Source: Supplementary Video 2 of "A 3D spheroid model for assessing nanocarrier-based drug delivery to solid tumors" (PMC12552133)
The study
The authors culture human pancreatic cancer cell lines (PANC-1 or BxPC-3) together with human pancreatic stellate cells (hPSC, a stromal cell type) in 3D, as a model for testing drugs and nanocarriers.

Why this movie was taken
It is part of the basic description of the cultures, filmed with and without added matrix. Here PANC-1 cells and SV40-immortalized hPSCs were mixed in one round-bottom, ultra-low-attachment well of a 96-well plate, in medium with 2.5% Matrigel (mainly laminin and collagen IV), left to settle for 30 min and centrifuged (800 RCF, 15 min). The cell ratio is not stated for the movie; the matching figure uses 5:1 PANC-1:hPSC. No drug or nanocarrier is mentioned. Single-panel, greyscale transmitted-light Incucyte time-lapse, with no fluorescent marker. The printed clock runs from 0d 0h to 10d 0h; 82 frames suggest about 3 h per frame (inferred). Printed scale bar 1.00 mm; field 4.34 x 3.25 mm.

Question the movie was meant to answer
How do the size, shape and compactness of the cell mass change, if at all, over the recording in this medium?

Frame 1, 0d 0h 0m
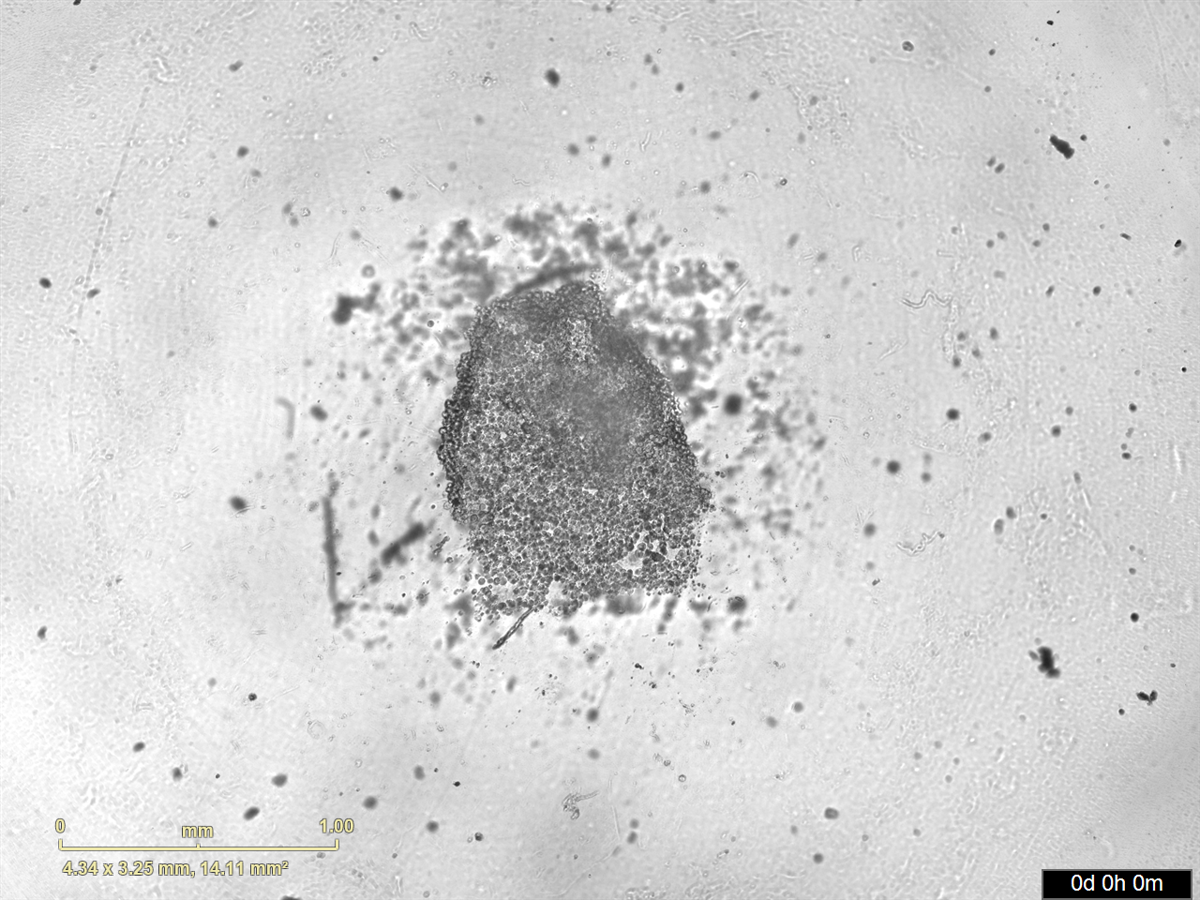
This well holds two human cell types that build a pancreatic tumour: PANC-1 carcinoma cells and immortalized stellate cells, the stroma that in patients lays down and contracts collagen-rich matrix. The non-adhesive well denies them a substrate, so they can hold only each other and the dilute laminin and collagen IV from the Matrigel. In other cell lines, spheroids aggregate, compact and then grow, with E-cadherin, actin and microtubules driving the first two phases (PMC6361217). Matrix-free spheroids of PANC-1 with immortalized stellate cells have almost no E-cadherin (PMC7251727), so added matrix and contractile stellate cells could matter more here. The movie tests whether this mixture tightens, and whether it then grows, over ten days.

At the start, the cells form a centrifuged pellet rather than a tissue. Most are still round and individually outlined, with bright gaps between neighbours, so close contact probably reflects packing by the spin more than mature junctions. The pellet is an irregular, angular sheet about 1.0 by 1.2 mm. The authors' matching pellet without Matrigel starts as a flat disc about 1.75 mm across, so this one either holds fewer cells or began contracting before the first image. It is thin and loose with holes at one end, but elsewhere cells pile up and absorb or scatter more light. The blurred specks around it lie at another level and cannot be counted as part of the pellet. Without a marker, the two cell types cannot be told apart.

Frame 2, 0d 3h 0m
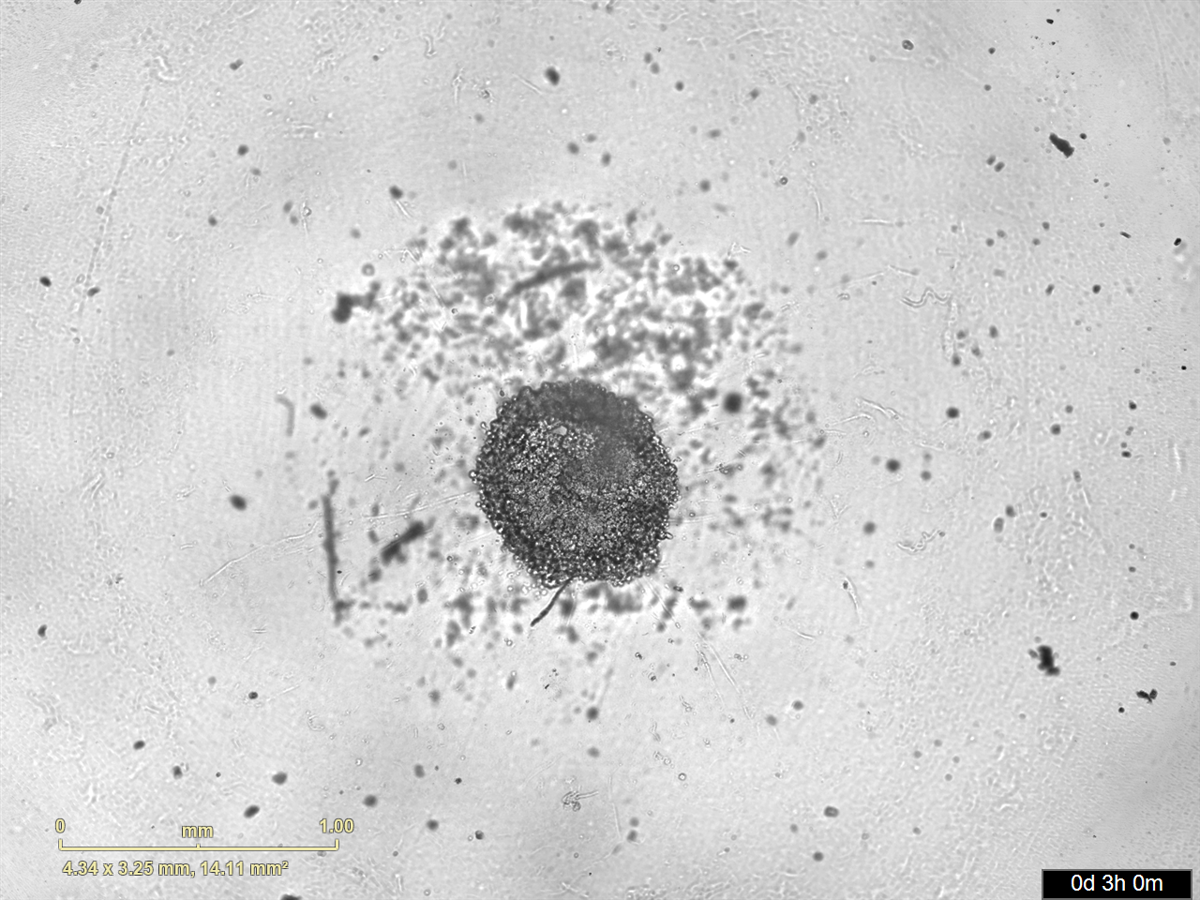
The cells have pulled their loose sheet into a rounder, thicker aggregate. In three hours it shrank from about 1.0 by 1.2 mm to roughly 0.75 mm across, about half its former area. The holes closed and the corners disappeared. The margin darkened, which suggests cells stacking rather than leaving. A fibre stuck to the edge was carried inward with them, so the pellet is moving as a mechanically linked whole.

This is too fast to reflect division. Probably early adhesions, through integrins on laminin and collagen IV as well as cell-cell contacts, are transmitting actomyosin tension, and stellate cells may contribute much of that force. Fine straight lines that were not visible at 0 h now point toward the mass from several sides, as matrix strands under tension would. In the authors' matching movie without Matrigel the sheet hardly shrinks in these three hours, opens gaps and shows no such lines. That single well started larger, but the contrast favours a matrix-dependent pull. Sliding down the curved well could help, especially as the far edge opposite the fibre retreated most. Cells are still round and separately outlined, so compaction is incomplete.

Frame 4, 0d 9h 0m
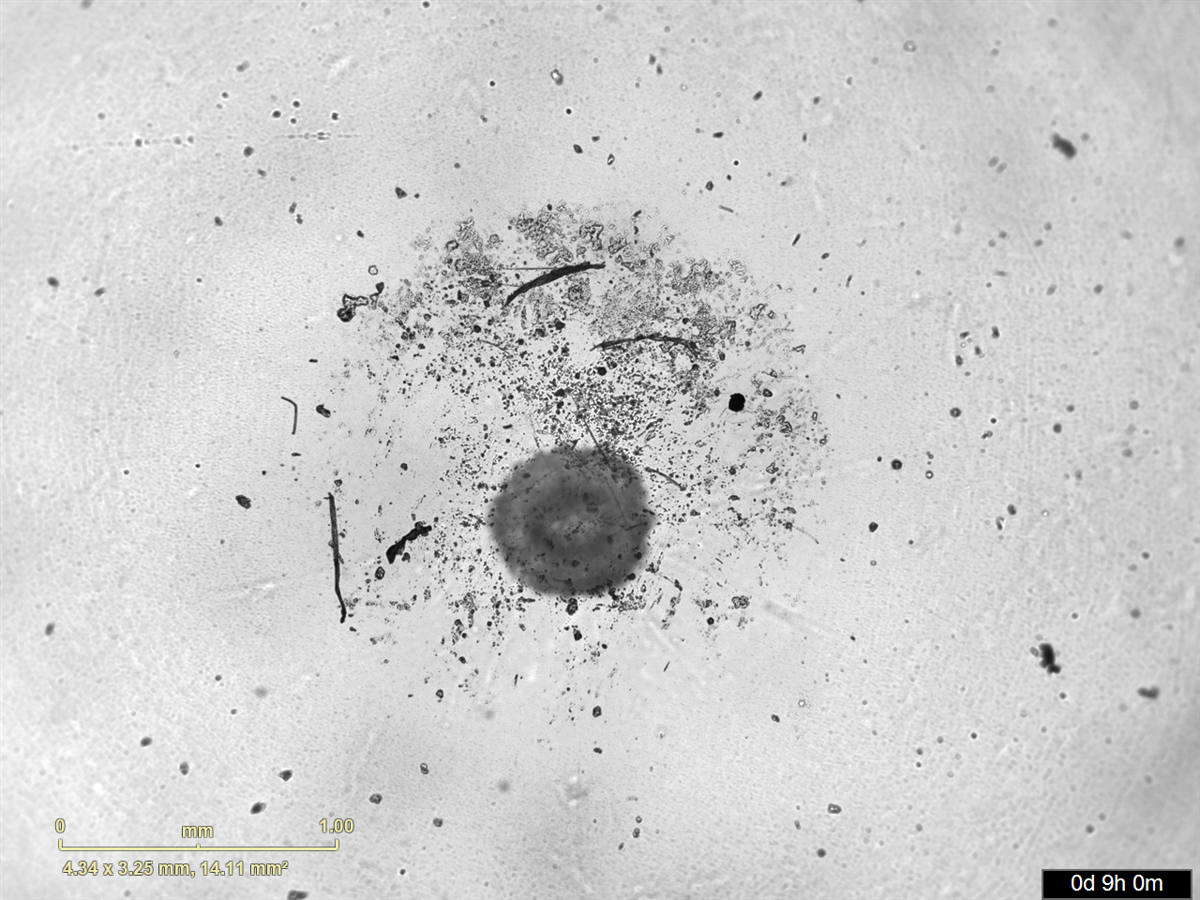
The cells keep drawing together, but more slowly: the aggregate narrows from about 0.73 mm to 0.64 by 0.57 mm by 6 h, then to about 0.58 by 0.55 mm by 9 h. Its projected area falls by roughly 40%, with most of the loss in the first three hours. The edge that retreated earlier again moves furthest, while the opposite edge hardly shifts. At 6 h a curved ridge separates a dense region on the retreating side from a paler one, so the sheet may be folding or piling up there as it contracts. Long fine lines also run toward the mass at 6 h, probably matrix strands tensioned by the shrinking cells.

Slowing is what I would expect if adhesions and actomyosin tension are increasingly opposed by crowded, compressed cells, though the stellate share of that force remains a guess. A paler centre suggests uneven thickness. Focus has moved off the aggregate by 9 h, so the lost cell outlines do not prove that junctions have sealed.

The surrounding specks and fibres, now sharp while the cells are blurred, are stationary debris at a different level, perhaps on the plate itself.

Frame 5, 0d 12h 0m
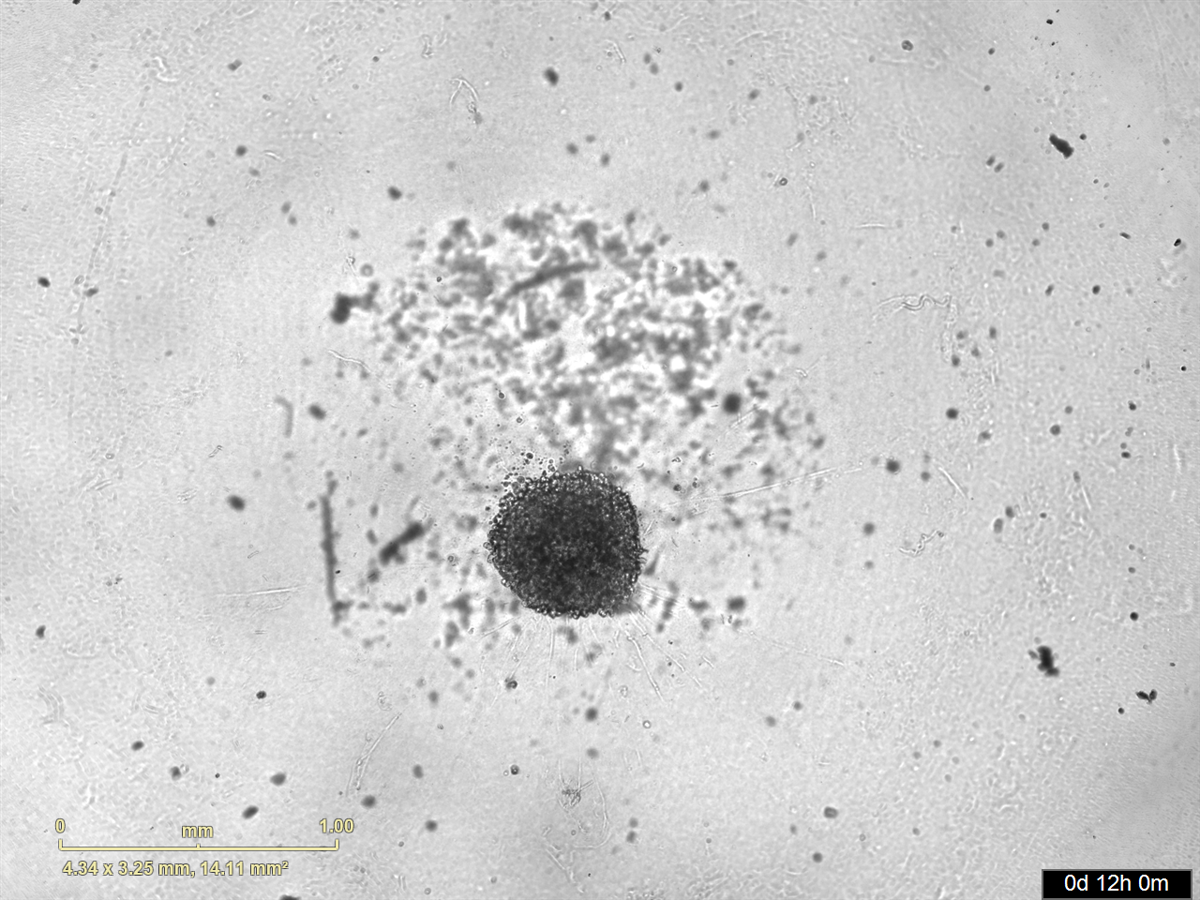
The aggregate has nearly stopped contracting: it measures about 0.56 by 0.54 mm, against 0.58 by 0.55 mm at 9 h, a difference within the uncertainty of the earlier blurred edge. Adhesion and cortical tension are probably now close to balanced by the resistance of tightly packed cells.

With the cells back in focus, those at the rim are still round, separately outlined and bulge outward, so the mass holds together without a smooth, sealed surface. That fits the looser packing of PANC-1 spheroids in other cultures (PMC7251727), although which cell type forms the rim is unknown. The interior is dark and more even, so the pale centre at 9 h was probably partly a focus effect. The whole mass lies slightly farther from the main debris field, perhaps by settling in the curved well, though refocusing could exaggerate this.

Fine straight lines fan out from the margin facing away from the debris field. They resemble the lines that pointed at the mass at 3 and 6 h, including some far from any cell, so they are more likely taut matrix strands than cell protrusions. If so, the cells are pulling on Matrigel as well as on each other. A few small round bodies by the opposite margin may be shed or unincorporated cells.

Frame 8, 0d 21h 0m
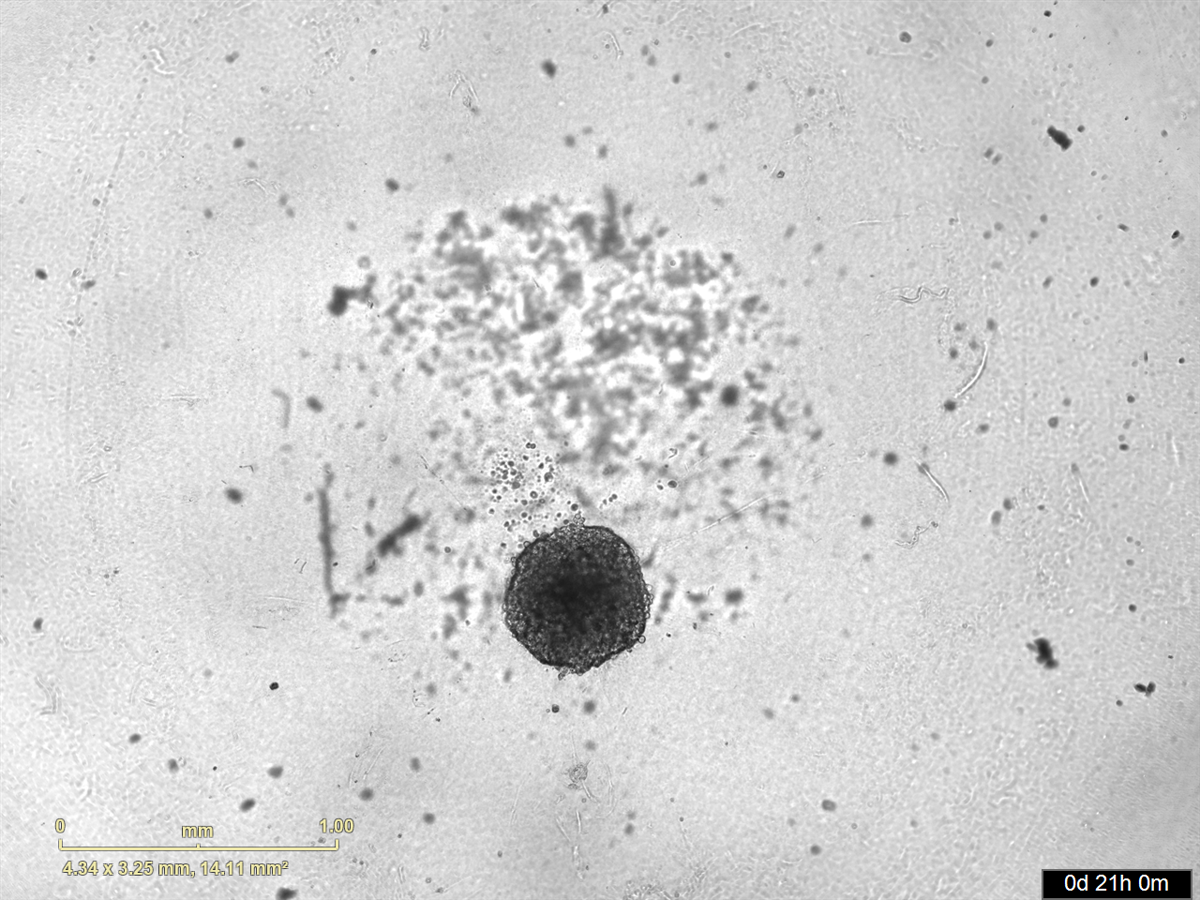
The cells are now remodelling the aggregate's surface more than its size. It tightens only slightly, from about 0.56 by 0.54 mm to 0.52 by 0.53 mm. The beaded rim of 12 h gives way first on one side, then around most of the margin, to a smoother dark outline with only scattered bulging cells. Surface cells are probably flattening against one another as cell-cell adhesions strengthen and cortical tension rounds the mass. So the loose rim I linked to PANC-1's looser packing was a stage, not a limit, though sealed junctions are not shown.

The spheroid also travels about 0.2 mm, fairly steadily, while the debris stays put, so its earlier displacement was not just refocusing. It moves toward the side where strands fanned out at 12 h, so uneven tension in the matrix may be towing it; sliding or rolling down the curved well is the alternative. It leaves behind round bodies of varied size, likely unincorporated or dying cells. A small knob of cells at the trailing edge, prominent at 18 h, has shrunk by 21 h, perhaps drawn back in.

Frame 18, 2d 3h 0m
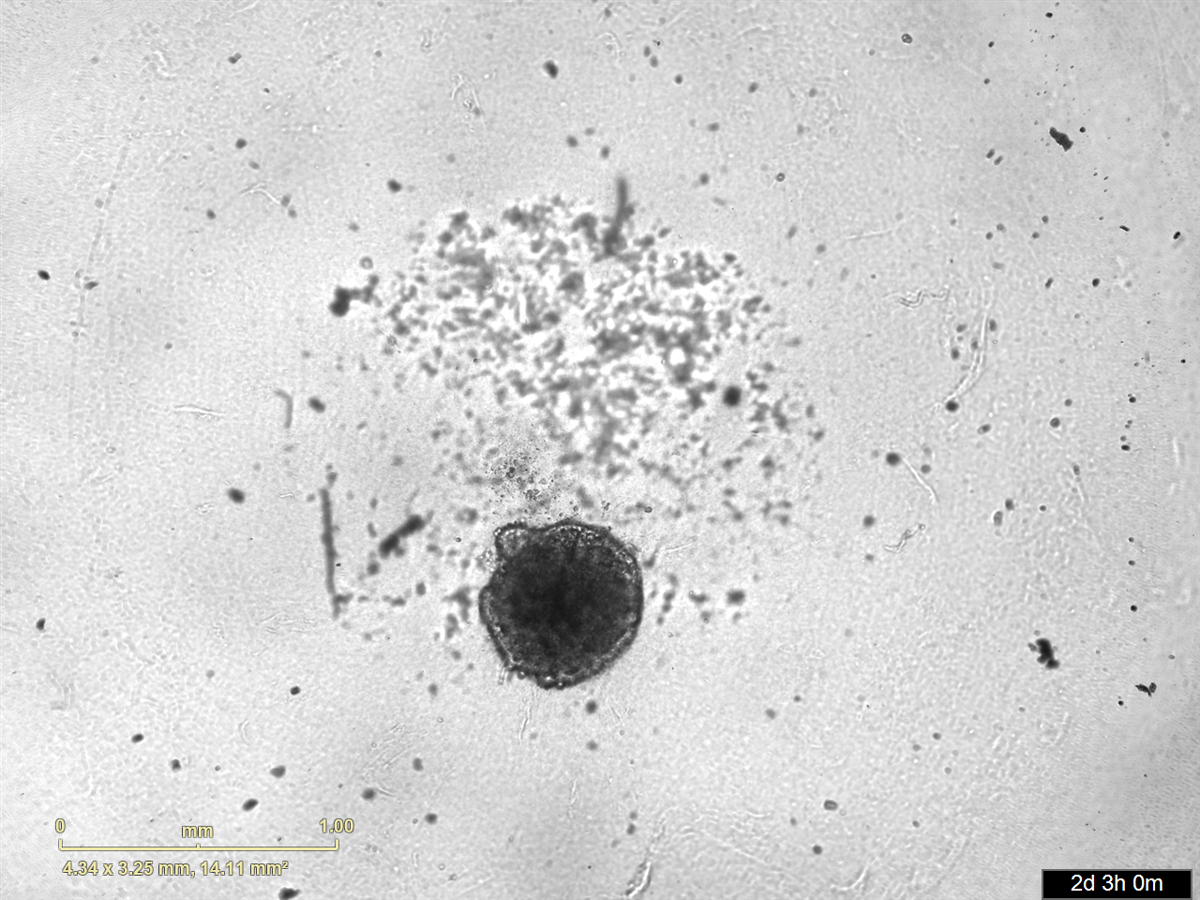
The spheroid has stopped compacting and begun to enlarge, from about 0.53 by 0.54 mm to 0.59 by 0.62 mm, roughly 30% more projected area. The widening over 30 h, with the interior staying dark or darkening, fits proliferation now outweighing compaction. In other spheroids of PANC-1 with immortalized stellate cells, nearly all stellate cells stain for the division marker Ki67, and their presence raises the dividing fraction of PANC-1 (PMC7251727). Swelling or flattening could contribute, and no divisions are resolved.

The surface keeps reorganising: at 1d 3h to 6h bright round cells line the rim, although a different level is in focus than at 21 h. Fine strands still reach the margin, and the outline has small pointed corners, as if matrix were pulling on the surface. By 1d 12h most of the margin is smooth, with a thin, paler layer outside the dark core, perhaps surface cells adhering more tightly. A small rounded bud appears on the side facing the debris field and persists, probably through local growth or capture of loose cells.

Travel away from the debris ends after about 1d 3h and then reverses slightly, by roughly 0.05 mm. The round bodies left behind look smaller and more granular, but the shift in focus could produce this, so their breakdown is not shown.

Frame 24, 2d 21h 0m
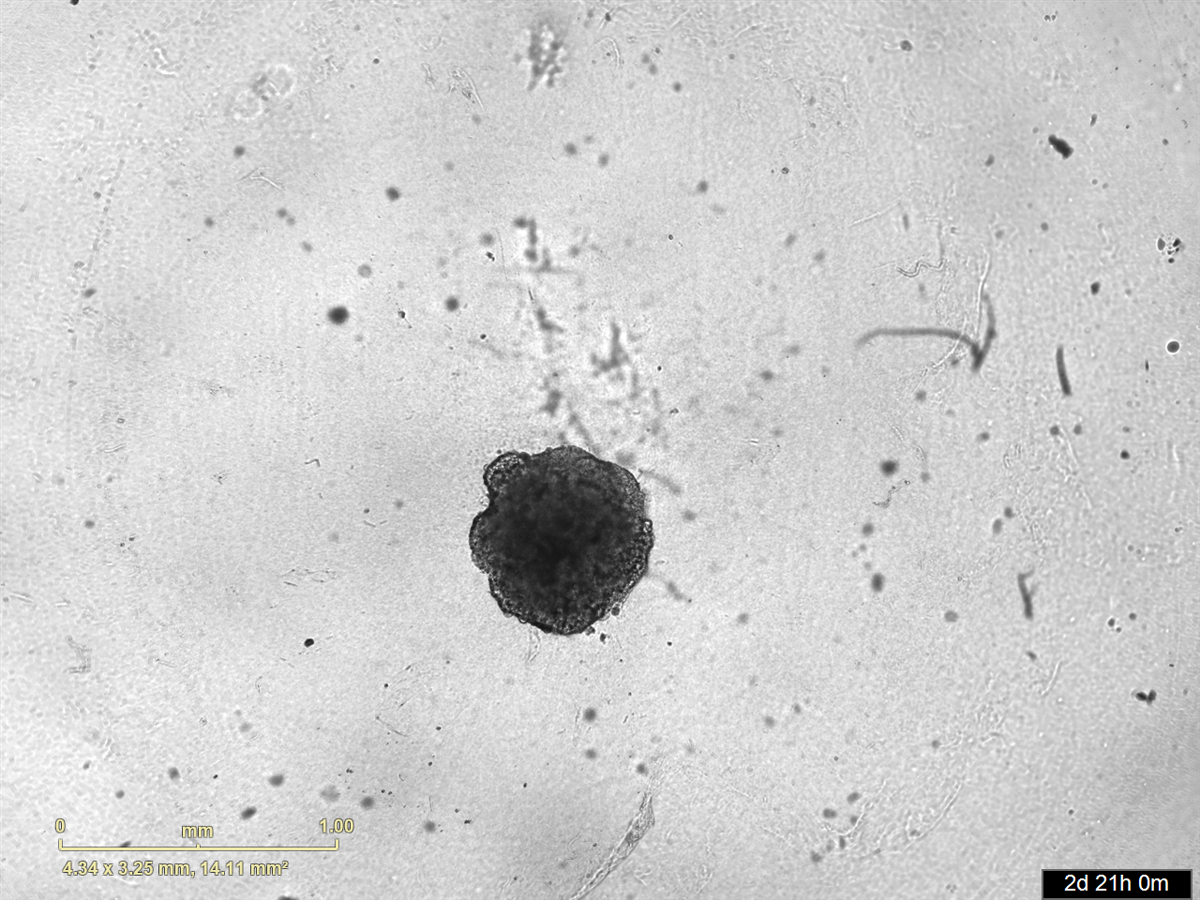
The spheroid keeps growing as one cohesive tissue, from about 0.59 by 0.62 mm to 0.67 by 0.69 mm. Projected area rises by a little over a fifth in 18 h, against about 30% in the previous 30 h, so expansion is steady to slightly faster. This strengthens the case for proliferation outpacing compaction, though flattening or swelling could still add to it.

Growth is becoming uneven: the bud persists beside a notch and the outline turns into shallow lobes, probably where surface cells multiply or spread faster than cortical tension can round them up. The dark core shows that the mass is thick or dense; it is not evidence of necrosis.

Between 2d 18h and 21h most of the debris and the round bodies vanish, and the spheroid jumps about 0.2 mm, probably because of a medium change or handling rather than cell migration. The mass survives with its bud in place, so its adhesions withstand the disturbance, while the loose bodies were never firmly attached.

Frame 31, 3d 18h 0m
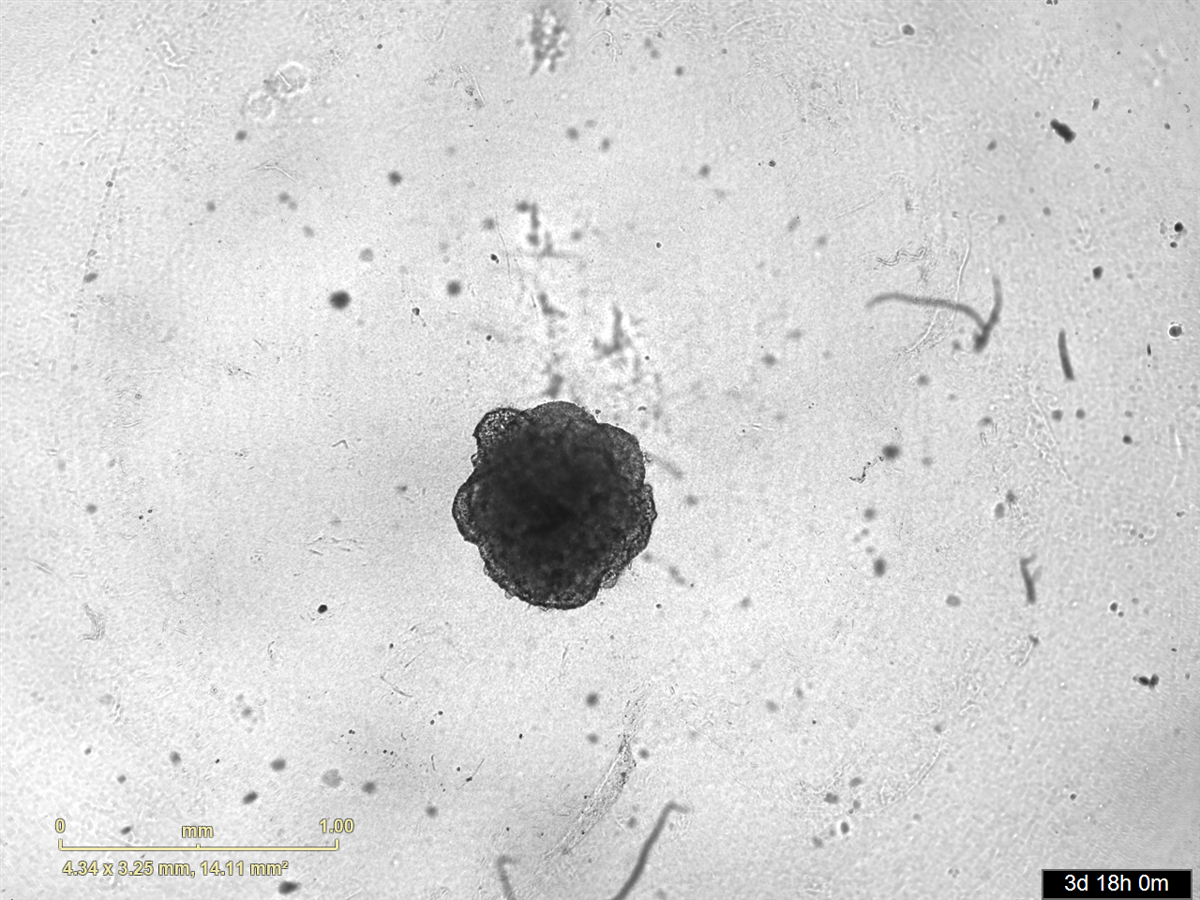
The cells keep enlarging the spheroid, which widens from about 0.67 by 0.69 mm to 0.74 by 0.75 mm and gains a little under a fifth in projected area over 21 h. If thickness grew in proportion, volume would double in about two and a half days, so proliferation remains the likeliest driver, though no divisions are resolved. The diameter rises slightly more slowly than before, which would suit growth concentrated in an outer shell.

The spheroid also sits in a moving surround. Fine fibres and particles on every side creep toward it at about 2 to 4 µm per hour, including a strand beyond the margin away from the debris. The movement reaches more than a millimetre out at similar speed, as expected of a connected sheet. Matrix drawn in by the cells is likely; matrix sagging down the round bottom is the alternative.

The shallow lobes become distinct domes around most of the margin, parted by clefts that largely keep their positions. The original bud broadens, and new domes swell beside it on the debris-facing side. Local clusters may be multiplying faster than neighbours, or a growing rim may be buckling around a less expandable core; which cell type forms the lobes is unknown.

Between 3d 12h and 15h the whole field shifts and a new fibre appears, probably from handling, and the lobes survive intact.

